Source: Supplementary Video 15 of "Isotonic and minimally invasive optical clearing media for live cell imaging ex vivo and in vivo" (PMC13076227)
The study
The authors develop SeeDB-Live, an isotonic medium containing bovine serum albumin, intended to reduce light scattering in live tissue by matching the refractive index outside cells to that inside. They test it on cultured cells, organoids, acute brain slices and the brains of living mice.

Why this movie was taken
It is part of the in vivo tests in the olfactory bulb. A 4-month-old Thy1-GCaMP6f mouse, under anesthesia, was imaged by two-photon microscopy through a window with skull and dura removed. Mitral cells express the calcium sensor GCaMP6f (grayscale; brighter when calcium rises). Two panels: left, labelled Control; right, labelled SeeDB-Live. In the matching figure, the bulb was imaged before and 1 h after applying SeeDB-Live, at 381 µm depth; the movie is probably the same recording. The odor, 1% valeraldehyde, was delivered to the nose (5 s in the figure); its onset in the movie is not stated. The printed clock runs from 0.00 to 34.44 s. No scale bar is visible.

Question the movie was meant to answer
How do the mitral cells and their fluorescence over time, including around odor delivery, appear in each condition?

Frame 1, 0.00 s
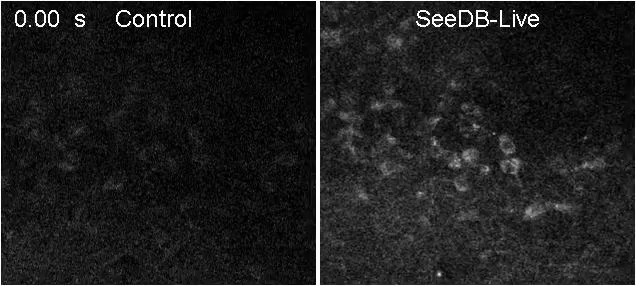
Mitral cells are the olfactory bulb's output neurons. Each typically sends one apical dendrite to a single glomerulus, where it receives input from sensory neurons sharing one odorant receptor, and its axon carries the result to olfactory cortex. Lateral dendrites connect it to inhibitory granule cells, so an odor can excite some mitral cells and suppress others. Firing admits calcium through voltage-gated channels, and GCaMP6f reports that rise within a fraction of a second but decays more slowly, blurring single spikes. Valeraldehyde, an aliphatic aldehyde, will test which cells respond and whether those responses can be read at this depth.

In the SeeDB-Live panel, a loose group of mitral cell bodies is resolved, several as rings around a dark center; GCaMP6f fills the cytoplasm but is largely kept out of the nucleus, as expected in healthy expressing neurons. Short bright streaks nearby are probably dendrites or cell bodies caught at their edge. In Control, the cells appear only as faint smudges. Reduced light scattering probably explains much of this difference, though a single frame cannot exclude higher resting calcium or a slightly different focal plane. Nor can it show whether any cell is active: brightness here mixes indicator expression with calcium, so this serves only as a provisional reference.

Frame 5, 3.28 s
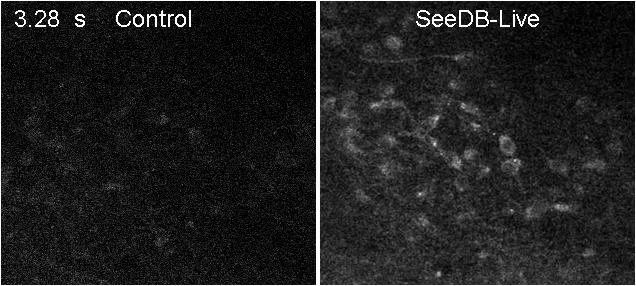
In the SeeDB-Live panel, mitral cell processes come into view, including a long thin neurite away from the main cell group and a fine branching one that runs between cell bodies. They are probably lateral dendrites, which carry spikes outward from the soma and release glutamate onto granule cells, recruiting inhibition. A spike-driven calcium rise could light up such a dendrite within one frame interval.

The rest of the population argues for a simpler cause. Several somata fade as the processes appear, and the lower cell of the bright ring-shaped pair changes its outline, already partly by 1.64 s. Calcium changes brightness, not the outline of a cell, so the tissue probably shifted slightly in depth, perhaps with breathing or pulse, bringing a neighboring slice of cells and dendrites into focus. Local activity cannot be excluded, but no coordinated odor response is evident. In Control, faint smudges also change, too close to noise to read as activity.

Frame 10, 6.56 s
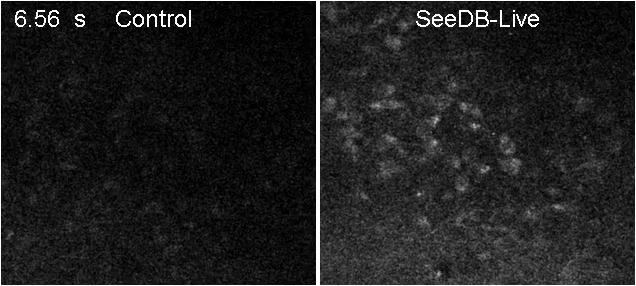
The mitral cells still show no shared odor response; what changes is mostly which part of each cell lies in focus. In SeeDB-Live, the lower cell of the bright pair sharpens at 4.92 s into a brighter ring with a process leaving its soma, probably a dendrite, then blurs and loses it by 6.56 s. GCaMP6f could rise and decay within that time, so a brief burst of spikes is possible. But the long neurite seen at 3.28 s is already gone at 4.92 s, and a nearby soma vanishes and then returns at 6.56 s. Such exchanges fit tissue moving through the focal plane, supporting the earlier reading.

By 6.56 s many somata are fainter, while a fine fibrous texture emerges below the main group. This is probably neuropil, perhaps lateral dendrites, moving into focus; dendritic calcium could contribute. Inhibition might dim somata, but would not blur their outlines. In Control, even the faint smudges are weaker, so cellular activity remains unreadable.

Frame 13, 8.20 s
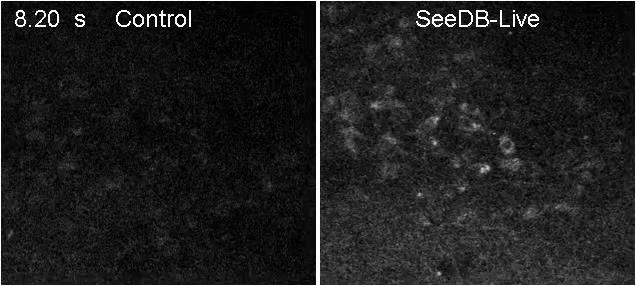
The mitral cells still show no shared odor response, and different cells are again cut at different levels. In SeeDB-Live, the upper cell of the bright pair now shows a crisp ring around a dark nucleus, so the focal plane probably passes closer to its middle, while its lower partner becomes dimmer and less defined. A small rounded soma below the main group loses its outline, leaving only a compact bright spot nearby, and the fibrous neuropil seen at 6.56 s fades. Another soma, in the middle of the group, takes on a tapered outline, perhaps where a dendrite leaves it.

One compact profile beside the bright pair brightens while staying in place. This could be a local calcium rise from a few spikes, but a change in focus would look the same, and one frame cannot separate them. The nucleus remaining dark in the ringed cell argues against obvious indicator overload there. In Control, faint smudges still cannot be followed as cells.

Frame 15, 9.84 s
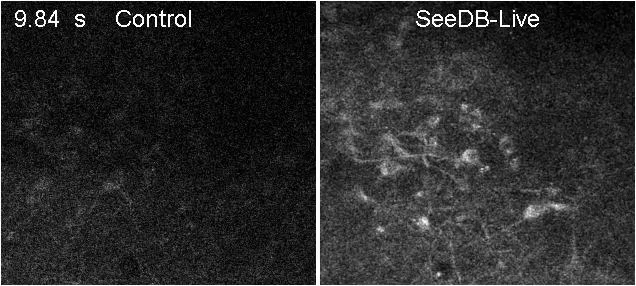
The mitral cells begin a shared response, probably to valeraldehyde, although no odor label is shown yet. In SeeDB-Live, the round soma at the right edge of the main group nearly triples in brightness, an elongated cell below the ringed pair brightens too, and branching dendrites light up between cell bodies. The diffuse neuropil signal rises by about half in both recordings, after varying by only a few percent. A focal shift swaps one set of structures for another; calcium entering many dendrites as spikes spread through them would raise the signal this widely.

In each recording the rise begins partway through the image scan, after roughly 60% of it in Control and within the first quarter in SeeDB-Live. Activity therefore probably switched on while this frame was being scanned, perhaps with the first inhalation of odor.

The response is selective: the ringed pair loses contrast against its brighter surroundings. Granule-cell inhibition could do this, though a depth shift may contribute. In Control, a faint soma with a curved process also emerges.

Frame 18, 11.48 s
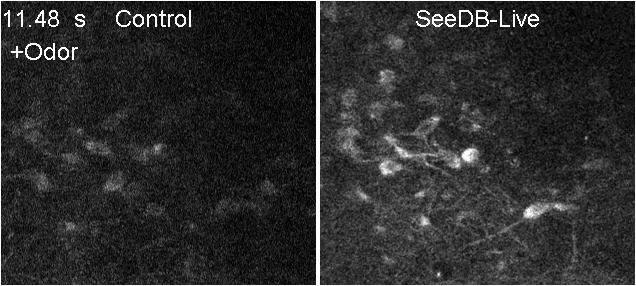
Mitral cells are now clearly responding to valeraldehyde: the +Odor label is on, and cells brighten together in both recordings. In SeeDB-Live, the round soma reaches more than four times its brightness at 8.20 s, and the elongated cell, a left soma, several upper cells and a branched, dendrite-like profile all gain signal. The two panels show the same patch of the cell layer, slightly offset, and in Control the counterparts of the round soma, the left soma and the branched profile rise out of near-darkness too. Recruiting the same cells in two recordings points to odor drive through their glomeruli rather than chance tissue movement. The rise at 9.84 s was thus probably the start of this response.

A long process reaching back from the elongated cell lights up, perhaps a lateral dendrite invaded by spikes.

The ringed pair has nearly vanished while its neighbors brighten. Odor-evoked inhibition is plausible; GCaMP6f has shown mitral cell suppression under anesthesia, though rarely [PMC6597857]. A local depth shift could still explain part of it.

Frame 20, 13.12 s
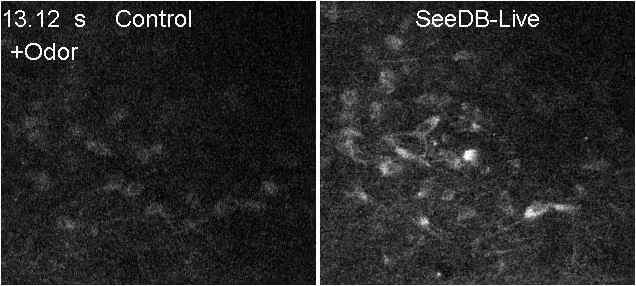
With the odor still on, the same mitral cells stay active in both recordings, at somewhat lower levels. In SeeDB-Live, the round soma and the elongated cell remain the brightest, the left soma drops by about a quarter, and the diffuse neuropil signal falls while staying above its earlier level. The pattern of bright cells closely repeats that at 11.48 s, so most of the change is in strength rather than in which cells are seen. GCaMP6f decays well within this interval, so the persistent signal implies continued spiking.

The decline probably reflects adaptation: mitral cell responses to a sustained odor commonly weaken, though some hold or grow [PMC5719977]. Control fits this mixture, since several of its strongest somata dim while a few cells farther along the layer, with elongated processes, hold or gain.

The ringed pair remains almost invisible, consistent with maintained inhibition. A thin neurite now appears among the upper cells where one lay at 3.28 s, so some depth movement continues alongside the response.

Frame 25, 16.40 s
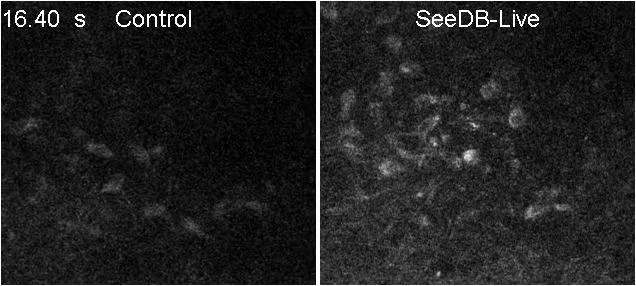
The odor label has gone off since 14.76 s, and mitral cell activity is subsiding. In SeeDB-Live, the diffuse neuropil signal returns close to its level before the odor, and the round soma, elongated cell and left soma all dim in place after staying bright through 14.76 s. The somata outlast the neuropil. GCaMP6f can halve within about 0.14 s in Thy1 mice [PMC4177405, visual cortex], so their lingering signal suggests that firing or somatic calcium declines gradually.

Two somata appear beyond the round soma, one of them ringed. They lie apart from the original ringed pair, which is still nearly invisible. The ringed one, dark before the odor, may be a cell firing late or after the odor, although a depth shift could also reveal it. A long neurite among the upper cells, clear at 14.76 s, disappears, which does suggest some movement.

In Control, the diffuse signal also falls. Most responsive somata hold or dim slightly, so they look clearer mainly because the glow around them has gone.

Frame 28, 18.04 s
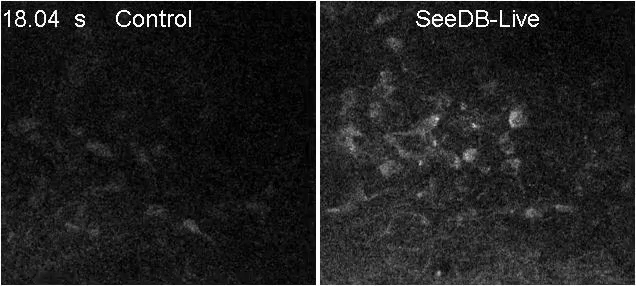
The odor-driven mitral cells keep declining together while cells that had dimmed begin to return. In SeeDB-Live, the round soma, elongated cell and left soma all fade further without changing place, consistent with firing falling and calcium being cleared. The elongated cell also shrinks to a compact profile, so focus may add to its loss.

The original ringed pair reappears at its former positions, faintly, about two to four seconds after the label went off. Its loss with the odor and return afterward fit suppression followed by release, although one trial cannot exclude a depth shift that happens to match.

The ringed soma that appeared at 16.40 s brightens further, mainly along one side, as the odor-driven cells fade. It may be a delayed or post-odor response; its neighbor almost disappears. Long thin neurites, probably lateral dendrites, emerge below the group, perhaps as the focal level changes slightly.

In Control, most responsive somata also fade, while one keeps its tapered process. The matching decline in both recordings supports falling calcium.

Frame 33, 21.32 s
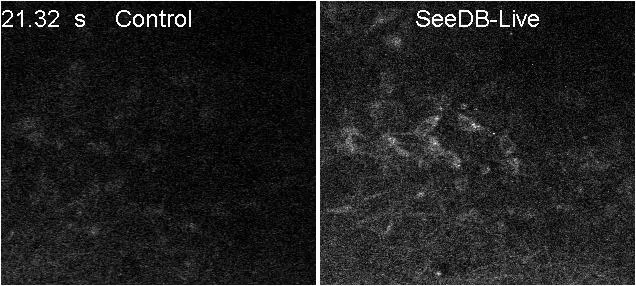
The last odor-driven mitral cell activity dies away over these 3.28 s. In SeeDB-Live, the round soma continues the steady fade that began as the odor ended, dropping from clearly bright at 18.04 s to almost background now, and the left soma and elongated cell follow. A smooth decline in place over several frames fits calcium being cleared as firing stops. The ringed soma that peaked at 18.04 s also fades back to the darkness it had before the odor, so its brightening was transient, as a delayed or post-odor burst would be.

The original ringed pair stays visible, with both outlines faint but recognizable.

Between the two fading cells, an elongated soma emerges around small bright spots already there at 18.04 s, and the tapered soma stays in place with its process. Fixed spots within changing cytoplasm suggest a modest depth shift as well; they may be autofluorescent lysosomal granules rather than local calcium.

In Control, the lower tapered soma also nearly fades out, and the formerly bright cells are dim.

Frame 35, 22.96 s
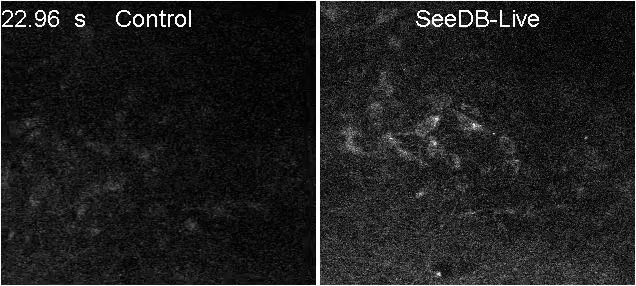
The mitral cells remain without a shared activity change, about 8 s after the odor label went off, and most differences again look like a new section through the same cells. In SeeDB-Live, the cell left of the tapered soma changes from two separate patches into one continuous slanting process, probably a dendrite now lying along the focal plane. The soma below the tapered one loses its link to a neighboring profile, which now looks like a small, separate cell. The neurites at lower left fade while another appears below the group. Propagating spikes could light up a dendrite, but would not dissolve a junction between two profiles.

The compact bright spots keep their places and brightness as surrounding cytoplasm changes, modestly supporting autofluorescent granules over calcium.

In Control, several somata and a faint thin process become clearer. Renewed firing is possible, but they faded only recently, so returning focus explains this equally well.

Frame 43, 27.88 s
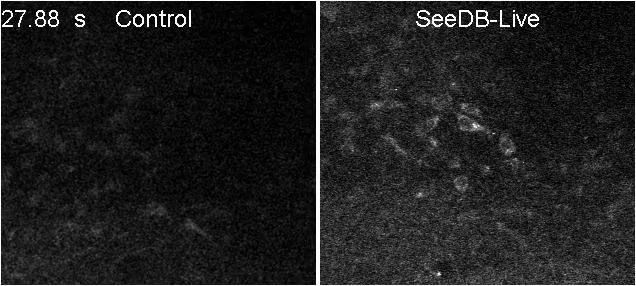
The mitral cells show no shared activity, about 12 s after the odor label went off; the focal level appears to cut several somata through the nucleus. In SeeDB-Live, the soma holding the fixed bright spots begins to open into a ring by 26.24 s and is well outlined at 27.88 s. The upper cell of the original ringed pair regains a clear ring, and the small rounded soma below the group returns over the same two steps. Restored resting calcium could help brighten the pair cell, but calcium alone would not newly outline several nuclei, so a depth shift is the simpler common cause.

The cells now in view are not those the odor drove: the round soma and elongated cell remain near background. Another soma at the group's far left fades, the slanting process thins, and a fine branching neurite appears at 26.24 s, then vanishes. The bright spots persist throughout, further favoring autofluorescent granules.

In Control, most left-hand somata fade while a tapered profile, perhaps a soma with its dendrite, reappears where one lay at 18.04 s.

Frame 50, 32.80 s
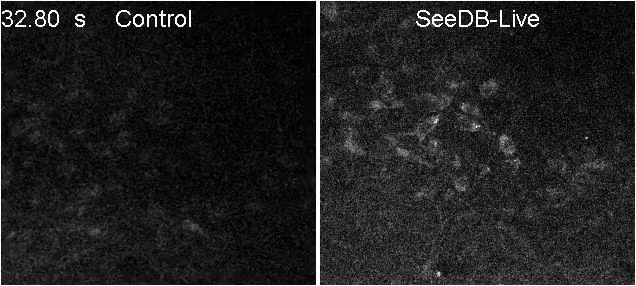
The mitral cells still show no convincing shared response, about 17 s after the odor label went off; the focal plane seems to have reached yet another level of the cell layer. In SeeDB-Live, a far-left soma and the slanting process both brighten by 31.16 s, the process swelling into a soma-like profile, and both persist at 32.80 s. Spontaneous firing could brighten them, but the neuropil below the group dims slightly as they do, and pale somata emerge to the right of the group.

By 32.80 s the soma holding the bright spots loses its ring, and the dark nucleus of the original pair's upper cell becomes less distinct. A rounded soma reappears above them, where one was seen at 16.40 s. The mid-group cell becomes a tapered soma whose thin process, probably a dendrite, reaches toward the slanting cell. A bright spot remains as the ring goes, again favoring an autofluorescent granule. The cells that responded to the odor stay dim.

In Control, the lower tapered profile shortens to a compact soma, again without a coordinated change.

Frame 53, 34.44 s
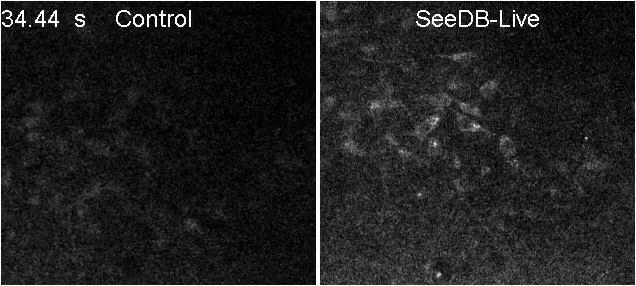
The mitral cells end the movie without a shared activity change, nearly 19 s after the odor label went off, though the optical section has shifted again. In SeeDB-Live, an elongated soma with thin processes, probably dendrites, emerges above the group where a long neurite was seen at 3.28 and 14.76 s, so the same cell probably returns to focus. The mid-group cell opens into a clearer ring, as does the upper cell of the original pair, while the rounded soma below the group and the pale somata to its right fade. Firing could brighten one cell, but would not uncover nuclei elsewhere.

Below the mid-group cell, a soma's cytoplasm fades around a bright spot that stays, again suggesting an autofluorescent granule. A dark round profile beside the lowest spot is perhaps a small vessel, since plasma lacks GCaMP6f.

In Control, the lower compact soma dims and others remain smudges. SeeDB-Live lets cell bodies and dendrites be followed here. Movement complicates individual cells, but it does not reproduce the widespread brightening seen with the odor.

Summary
Mitral cells receive sensory input at olfactory glomeruli and carry it to the cortex, while granule cells inhibit them through their lateral dendrites. Spikes admit calcium, which GCaMP6f reports. From 0.00 to 8.20 s, SeeDB-Live shows somata with dark nuclei and some processes, but no shared response. At 9.84 s the diffuse signal rises by about half in both recordings, beginning partway through the scan, probably as odor-driven activity starts. With the label on (11.48–14.76 s), a stable subset of somata and dendrites is bright, including the round and elongated cells. Diffuse signal is nearly back by 16.40 s; the somata fade in place until about 21.32 s.

The original ringed pair nearly vanishes with the odor and returns faintly at 18.04 s, which suggests suppression and release. Another ringed soma brightens only after the odor. Later, cells enter and leave view without coordination, probably largely through depth movement.

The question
The movie answers this well for appearance. SeeDB-Live resolves cytoplasmic rings, dark nuclei and thin neurites (0.00, 8.20, 22.96 and 34.44 s), whereas Control shows mostly blurred profiles. Both show the same patch of tissue, slightly offset, so less scattering is a likely cause, although exact focus and resting calcium may differ.

It also shows an odor-linked response in both conditions. Matching cells brighten in each, about 9% of the imaged area rises clearly, and the pattern repeats across the labelled frames. Movement alone does not explain this: a fixed spot that brightens with focus does so at 11.48, 22.96 and 34.44 s, but the responding cells do not brighten at the later two times. Dendritic signals and the dimming of the pair are read mainly in SeeDB-Live. With one trial per condition and no blank, the movie cannot establish odor tuning, prove inhibition, or show that physiology is unchanged.

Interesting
1. The ringed pair dims as its neighbors brighten, then returns. Odor-evoked inhibition is plausible (moderate confidence), but a depth shift may contribute, and Control is too dim there to confirm it. Repeated odor and blank trials with a calcium-insensitive red marker would separate them; blocking GABA receptors would test inhibition.

2. One soma, dark before the odor, appears at 16.40 s, peaks at 18.04 s and is gone by 21.32 s. It could be a delayed or post-odor response (low to moderate confidence). Separately, the round and elongated cells end dimmer than before the odor while the fixed spots do not, perhaps through lasting suppression or slow depth drift. More trials and fast z-stacks would test both.

3. Several compact bright spots keep their places while surrounding cytoplasm changes; they may be autofluorescent lysosomal granules (moderate confidence). A dark round profile beside the lowest spot, with a counterpart in Control, may be a small vessel (low confidence). Spectral imaging, unlabelled littermates and intravenous fluorescent dextran would distinguish these.

